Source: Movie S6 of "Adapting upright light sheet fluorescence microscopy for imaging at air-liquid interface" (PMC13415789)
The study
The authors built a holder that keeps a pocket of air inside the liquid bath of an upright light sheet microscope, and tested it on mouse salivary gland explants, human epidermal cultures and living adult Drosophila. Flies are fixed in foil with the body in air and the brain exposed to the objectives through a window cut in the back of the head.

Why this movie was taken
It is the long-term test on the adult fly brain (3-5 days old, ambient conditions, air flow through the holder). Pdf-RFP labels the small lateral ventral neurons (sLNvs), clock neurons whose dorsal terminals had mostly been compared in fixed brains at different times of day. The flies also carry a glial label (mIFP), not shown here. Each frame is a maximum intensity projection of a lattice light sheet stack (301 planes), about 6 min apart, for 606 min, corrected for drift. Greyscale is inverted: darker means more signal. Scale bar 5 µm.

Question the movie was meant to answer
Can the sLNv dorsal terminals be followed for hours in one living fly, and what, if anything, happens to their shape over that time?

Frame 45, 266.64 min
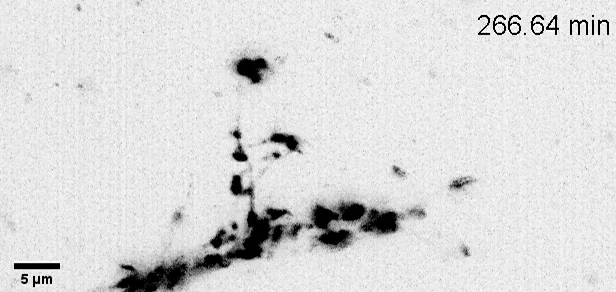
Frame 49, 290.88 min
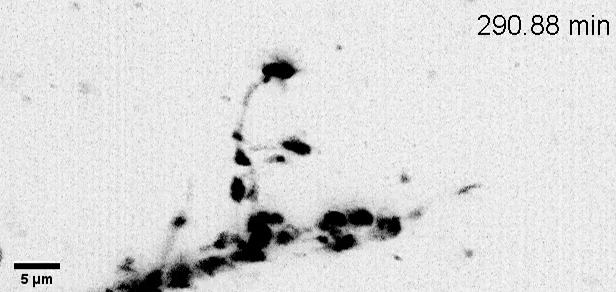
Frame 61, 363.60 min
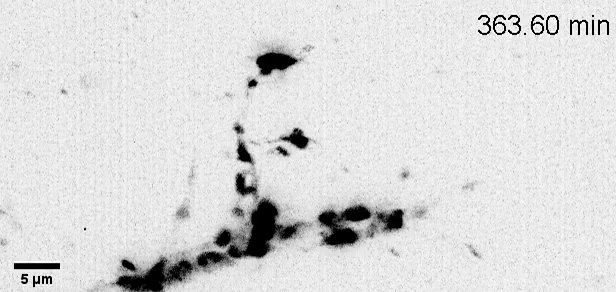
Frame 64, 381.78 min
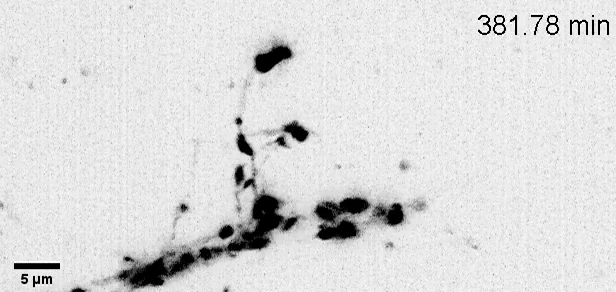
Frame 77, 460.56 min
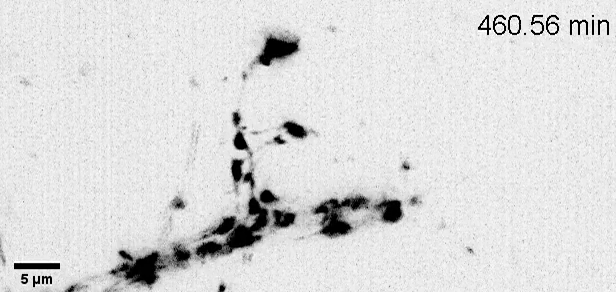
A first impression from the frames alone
An adult clock-neuron process lengthens for over 3 h, then stops and stays. Frames show: a thread beyond the bead is clear at 261 min (about 4 µm), reaches slightly over 9 µm by 461 min (about 2 µm per hour), then holds at 9-10 µm to 606 min while getting fainter. The bead and a thread joining it to the bundle are visible earlier, so this lengthens an existing twig. The end advances while brightness rises and falls, and swellings appear along it at 400, 412 and 448 min. Known: fixed-brain studies infer daily arbor change but cannot see single branches grow. Inference: a bounded growth bout in which tip advance and cytoplasmic filling are partly separate. Slow filling of a thread too thin to detect is the main alternative.

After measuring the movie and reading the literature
One clock-neuron twig grew, then stopped growing
In one living adult fly, one hair-thin process of a clock neuron lengthened by about 2 µm per hour until its visible end stood 9-10 µm from its base, where it stayed for about two and a half hours; the paper already shows this growth but gives no rate and does not mention the halt.

What this movie cannot test: there is one process in one fly, a cytoplasmic label, a projection, and no time of day. A membrane marker, the raw stack and further flies are missing.

The dorsal terminals of the sLNv clock neurons are thought to change shape daily, a view built mainly on fixed brains. The first reader picked out a fine process beyond a bead near the incoming axon bundle.

The observation holds. The bead and its link to the bundle are there from the start. A faint stub appears at frames 37-41 and a clear thread from frame 44. The visible end moves from 4.5 µm to 9-10 µm from the bead. Six threshold choices give 1.7-2.5 µm/h, a break at 418-461 min and a plateau of 8.8-10.5 µm; the brightness-matched one gives 1.8 µm/h and 9.7 µm. The advance is uneven: 6 of 29 steps are backwards. After the break the length is flat at four thresholds and falls at the two strictest, which fading would produce but slow shortening would too. One apparent jump to 13 µm is a separate punctum.

Is it growth or filling? At frames 43-56 the near part is at its brightest, yet the zone 6.5-8.9 µm out is at control level. At frames 89-101 the near part is about three times dimmer, yet that zone is positive, 41 against a control of 9. A full-length thread that merely brightened would not do this. A synthetic thread of late brightness is found in all 36 early frames, though only 61% of the time at half brightness. A membrane thread that widened from its base remains possible, because sLNv filopodia seen with a membrane marker were not filled by Pdf-RFP. I favour true elongation at 0.72. Arrest of the visible end is likely (0.9); arrest of the membrane tip is only even odds.

The idea that tip advance and filling are partly separate is not shown. Some frames have doubled lines from motion, and swellings cannot be followed at 6 min spacing.

The source paper already reports this event. Figure 4c arrows this very process at 145, 297 and 448 min, and the text calls it extension over many hours, as part of circadian remodelling. It gives no rate and does not show the hold: its last panel sits near the break. The circadian link is untested here, and the brain was dissected, sealed and repeatedly illuminated.

Movie S5 is a single time point, so nothing repeats. What is left as new is a rate and a halt for one reported process.

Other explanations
1) A pre-existing membrane thread that fills or widens from the base outwards. For: sLNv filopodia seen with membrane GFP are not filled by Pdf-RFP (PMC13561074). Against: free diffusion of a small protein over 10 µm should take seconds to minutes (established physics, not measured here), so a 3 h front would need slow widening or a barrier. Needs a membrane marker; about 0.2. 2) Reorientation of a thread first lying along the projection axis. For: projection only; bead moves 20-25 px up over the movie. Against: similar direction throughout, and no comparable thread at other in-plane angles in frames 1-36, except that 55-58 degrees is masked by the main arbor. Needs the 3D stack; about 0.06. 3) Growth produced by threshold or brightness alone: about 0.02. 4) Real growth caused by dissection, sealing or light rather than the daily cycle: cannot be told apart here; it concerns cause only. 5) For the halt: the tip goes on or slowly shortens below detection, or leaves the imaged volume; not excluded.

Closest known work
Nearest: PMC13415789 (source, opened): same process, growth reported and arrowed. Left as new: a rate, and the halt of the visible end, for one process. PMC13561074 (opened, passages): ex vivo sLNv terminals carry many thin filopodia from boutons, visible with membrane GFP but not Pdf-RFP; no time-lapse of growth in the passages read; supports the filling rival. PMC4728134 (opened, passages): live filopodia of pupal R7 growth cones, transient (<8 min) and stable (>60 min); other cell, development. PMC5830414 (opened, passages): adult MBON boutons and major dendrites stable for 10 days; other neuron. PMC13202839 (opened, passages): ex vivo vesicle imaging in sLNv terminals, not branch growth. PMC2270325 (opened by search words only, returned a reference list): title paper on circadian remodelling. Ispizua et al. 2025 (Curr Biol) seen only as a citation. Reference 45, adult fly brain on an oblique plane microscope, was not found by search.

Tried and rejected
Repeated frames (none). Band-average length (failed its injection control). Uniform filling (contradicted). Early thread at another in-plane angle (none outside the masked sector). Brightness set by sharpness (correlations 0.16 and 0.20, not significant; does not exclude it). Whole-arbor stretch from the top terminal (tracker jumped; not used). Extension to 13 µm at frame 77 (separate punctum). A right-hand process visible about frames 22-54 and nearly gone by 58 was not measured and is not counted.

